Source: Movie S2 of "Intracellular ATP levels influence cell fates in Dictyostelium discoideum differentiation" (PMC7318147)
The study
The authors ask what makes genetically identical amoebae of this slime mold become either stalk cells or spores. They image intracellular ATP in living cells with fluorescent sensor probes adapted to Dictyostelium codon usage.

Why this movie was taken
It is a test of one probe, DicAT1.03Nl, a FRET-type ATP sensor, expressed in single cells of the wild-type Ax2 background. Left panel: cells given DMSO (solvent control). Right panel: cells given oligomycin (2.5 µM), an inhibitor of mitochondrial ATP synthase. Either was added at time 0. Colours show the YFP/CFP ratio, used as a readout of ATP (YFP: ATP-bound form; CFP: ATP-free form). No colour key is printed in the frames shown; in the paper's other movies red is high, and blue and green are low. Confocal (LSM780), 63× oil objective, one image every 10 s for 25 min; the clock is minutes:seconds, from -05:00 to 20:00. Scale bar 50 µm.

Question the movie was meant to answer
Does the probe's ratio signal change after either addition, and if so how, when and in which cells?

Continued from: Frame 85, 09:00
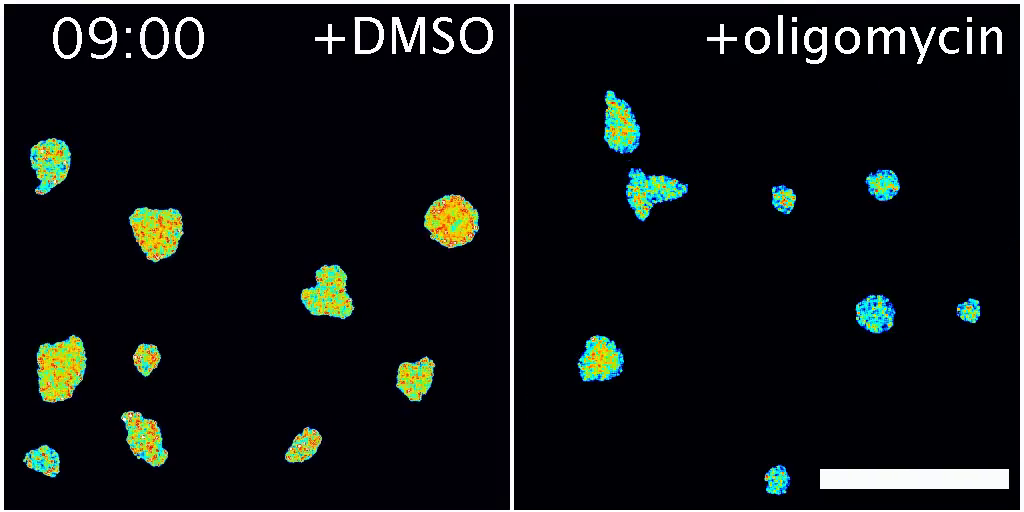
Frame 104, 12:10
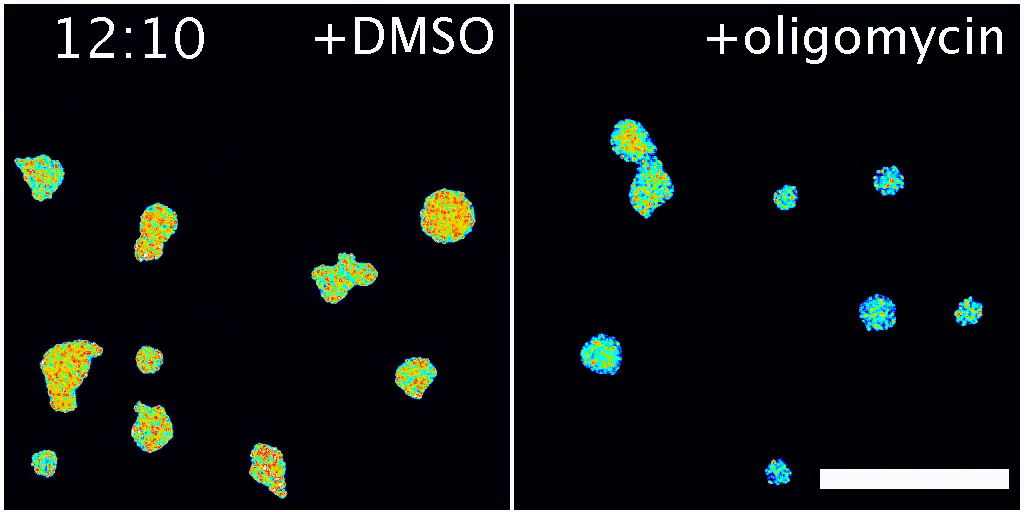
Sustained synthase block now appears to be keeping ATP low in most treated amoebae, which are quiet. The lower-left cell has the clearest new fall: it draws in its remaining lobes and rounds by about 09:30, and its YFP/CFP ratio drops well below its 09:00 level by 11:10. It joins the large, uppermost and smaller cells, which stay low, compact and almost in place. Too little ATP for actin and myosin cycling could explain this, but the lower-left cell had already slowed from about 6 µm/min before addition to about 1 µm/min while its ratio was still high, so signalling or weakened adhesion could also quiet and round these cells.

The two upper-left neighbours resist longest. The lower one withdraws its arms by 11:10, then meets the other by 12:10; the upper one keeps the group's highest ratio, perhaps through stronger glycolysis.

DMSO cells hold their ratio while reshaping. One bends around a gap at 10:40 and closes it by 11:40, as a macropinocytic cup or merging arms might, with no vacuole visible. The large round cell remains high, so its rounding has another cause, possibly mitosis.

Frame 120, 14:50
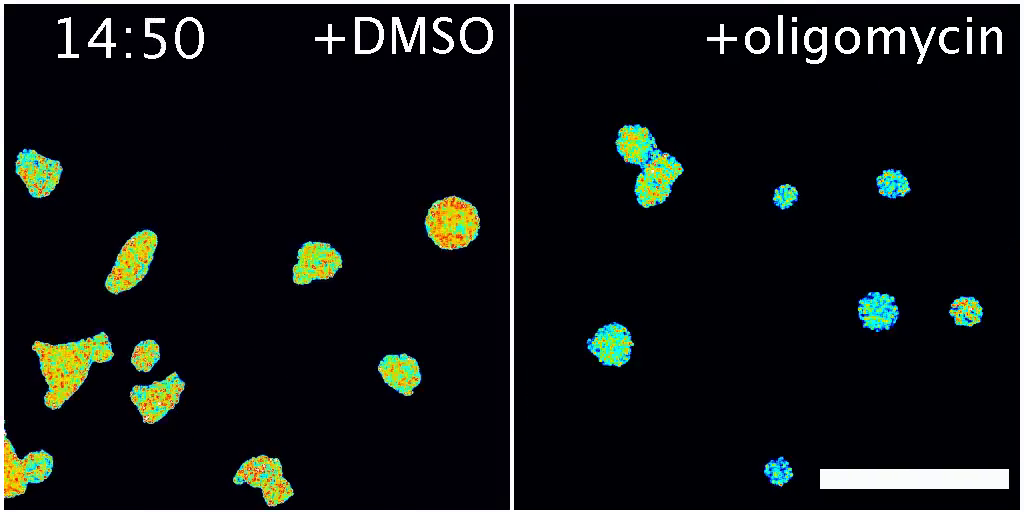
Most oligomycin-treated amoebae stop losing ATP signal and several read slightly higher. Between about 13:00 and 14:50 the YFP/CFP ratio rises clearly in both upper-left cells, more modestly in the large cell's small neighbour and slightly in the lower-left and uppermost cells, without a matching DMSO rise. Glycolysis may now be meeting a reduced demand; but a shared step occurred before addition too, so focus could produce part of it. The large cell and most small cells remain low. They have not stopped entirely: the lower-left cell shifts about 4 µm by 14:00 and shows a small bump at 14:50. The two upper-left cells stay in contact, and the lower one extends a lobe from 14:00, so its actin machinery remains powered.

DMSO cells keep remodelling at steady ratios. A high-reading cell enters from the edge at 14:10 and touches the lower of the two low-reading cells by 14:30; each keeps its own level at 14:50, as expected of intact membranes. The large round cell shows no cleavage furrow, leaving mitosis unconfirmed.

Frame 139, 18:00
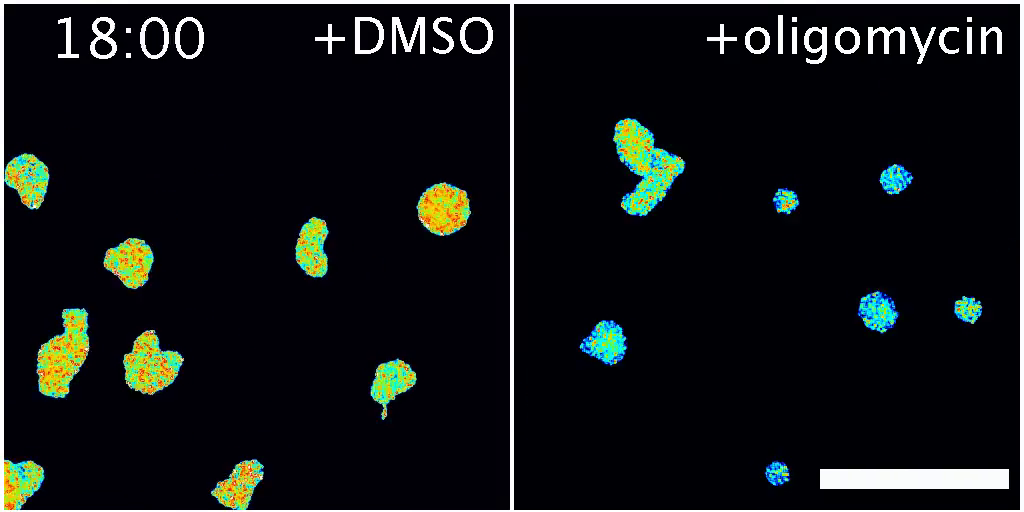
Oligomycin-treated amoebae settle back to a lower but nonzero ATP readout that still powers limited actin work. The partial rise does not last: by 18:00 the large, uppermost and lower-left cells, the small neighbour and the lower of the two upper-left cells read lower again. The lower-left cell nevertheless draws its bump out into a blunt point by 16:20 and keeps it, and the uppermost cell, now small, extends a thin projection by 15:50 and loses it by 17:00. The two upper-left cells still resist best and lengthen in contact, probably through stronger glycolysis.

DMSO cells hold their ratio while reshaping. A larger cell reaches its small round neighbour, making a thin bridge by 15:10 and one outline by 18:00. They had been separate, about 25 µm apart, since -05:00, and their areas add up, so these are two cells pressed together, overlapping or perhaps fused; their similar ratios cannot decide. The high-reading cell and its low-reading contact still differ clearly, so touching does not pool ATP there. The large round cell shows no furrow; a patch of about 3 µm inside it reads low until about 17:00, probably a vacuole or organelle that excludes probe, since free ATP would spread within seconds.

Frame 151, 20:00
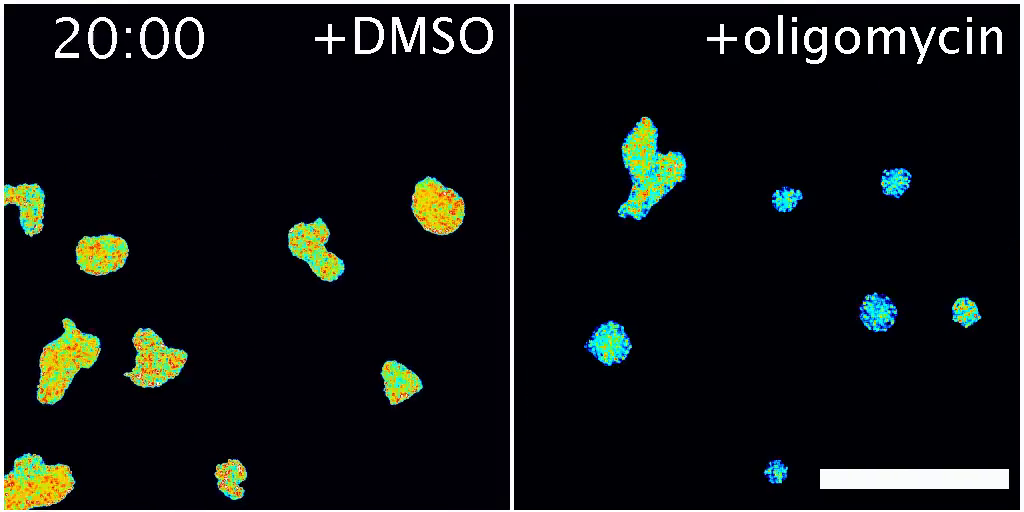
By 20 minutes, blocking ATP synthase appears to have left most oligomycin-treated amoebae at a low ATP level that is still edging down, while the DMSO cells keep theirs. The large, uppermost and lower-left treated cells reach about their lowest YFP/CFP ratios of the movie, and the last draws in most of its blunt point by about 19:20 and rounds up. The two upper-left cells remain in contact and keep reshaping at an intermediate ratio, slightly below 18:00, so their resistance is only partial. Glycolysis probably sustains what remains. Cytosolic acidification could contribute to the lower ratio, since YFP-based FRET probes can be pH sensitive (PMC8471286), although Venus-type YFP resists it better (PMC3291659); this movie cannot exclude it.

DMSO cells remodel without a sustained fall. The large round one pushes out a broad bulge by 19:20 and becomes oval without a furrow, which weakens my mitosis suggestion. Another loses its thin tail by 18:40, probably through myosin II contraction, and becomes triangular by 20:00. The high-reading cell still presses against its low-reading neighbour without evening out, which again argues for separate ATP pools.

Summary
Dictyostelium amoebae balance ATP made mainly by mitochondrial respiration against its use in crawling, ion pumping and biosynthesis. Oligomycin stops protons driving ATP synthase. Before addition, DMSO cells crawled at a nearly steady YFP/CFP ratio, but all eight cells awaiting oligomycin slipped together by about 0.1 of the displayed range, then stepped back up at -00:10, one frame before the labelled addition. That is probably focus or handling. At 01:40 there was no fall. From about 02:00 the treated ratio fell, and by 03:20 seven of eight cells were below their own pre-addition minimum; the uppermost followed at about 06:00. The lower-left cell rebounded at 05:20-06:00, dropped by 07:20 and was clearly low by 11:10. After a small rise at 13:00-14:50, most treated cells drifted to their lowest ratios by 20:00, rounded and nearly stationary, though limited protrusion continued. The two upper-left cells kept an intermediate ratio and kept reshaping. Glycolysis probably supports the remaining ATP. DMSO cells kept reshaping, and their group ratio crept up slightly.

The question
Yes. After oligomycin the probe's ratio falls in all eight treated cells; after DMSO there is no comparable fall. Compare 01:40, when the groups still look alike, with 09:00 and 20:00. The group loses about 0.25 of the displayed range, more than twice the drift before addition. The uppermost and lower-left cells lose most, after a delay; the large cell ends among the lowest; the two upper-left cells respond weakly. Direction is clear, but exact onset is uncertain to a minute or so because of the unstable baseline. The paper's Movie S1, with the intensity probe DicMaLionG, agrees in direction: treated cells stay bright to about 04:20, then nearly all dim by 07:30, while DMSO cells do not. The result supports ATP sensing without proving it: acidification could contribute, the frames carry no colour key, and only one field is shown per treatment.

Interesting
1. Treated cells lose signal at different times and in steps, and two neighbours resist. Glycolytic capacity, drug entry or shared ancestry could explain this. I am fairly sure of the spread, but not of its cause, and focus adds to the fluctuations. Tracking many cells in z-stacks, including known sisters, and adding a glycolysis inhibitor would test it.

2. Low-ratio treated cells become round and quiet, while the resistant pair keeps remodelling. Azide, another respiratory poison, also rounds Dictyostelium (PMC8635511). Yet the large cell stopped travelling by about 01:30, and the lower-left cell had slowed from about 6 to 1 µm/min, before their ratios had clearly fallen; a large round DMSO cell also stays high. I am moderately sure of the association, but low ATP may not be the first cause. Washing out the inhibitor while imaging F-actin and the probe, alongside a pH sensor and an ATP-insensitive probe, would test it.

3. Two DMSO cells read low for the whole period in which they can be followed alone. The lower one stays low while pressed for more than five minutes against a high-reading cell. Separate ATP set points, perhaps relevant to later fate, or dim-probe bias could explain this. I am sure of the difference, not its meaning. Checking ratio against probe brightness, then following these cells through development, would help.

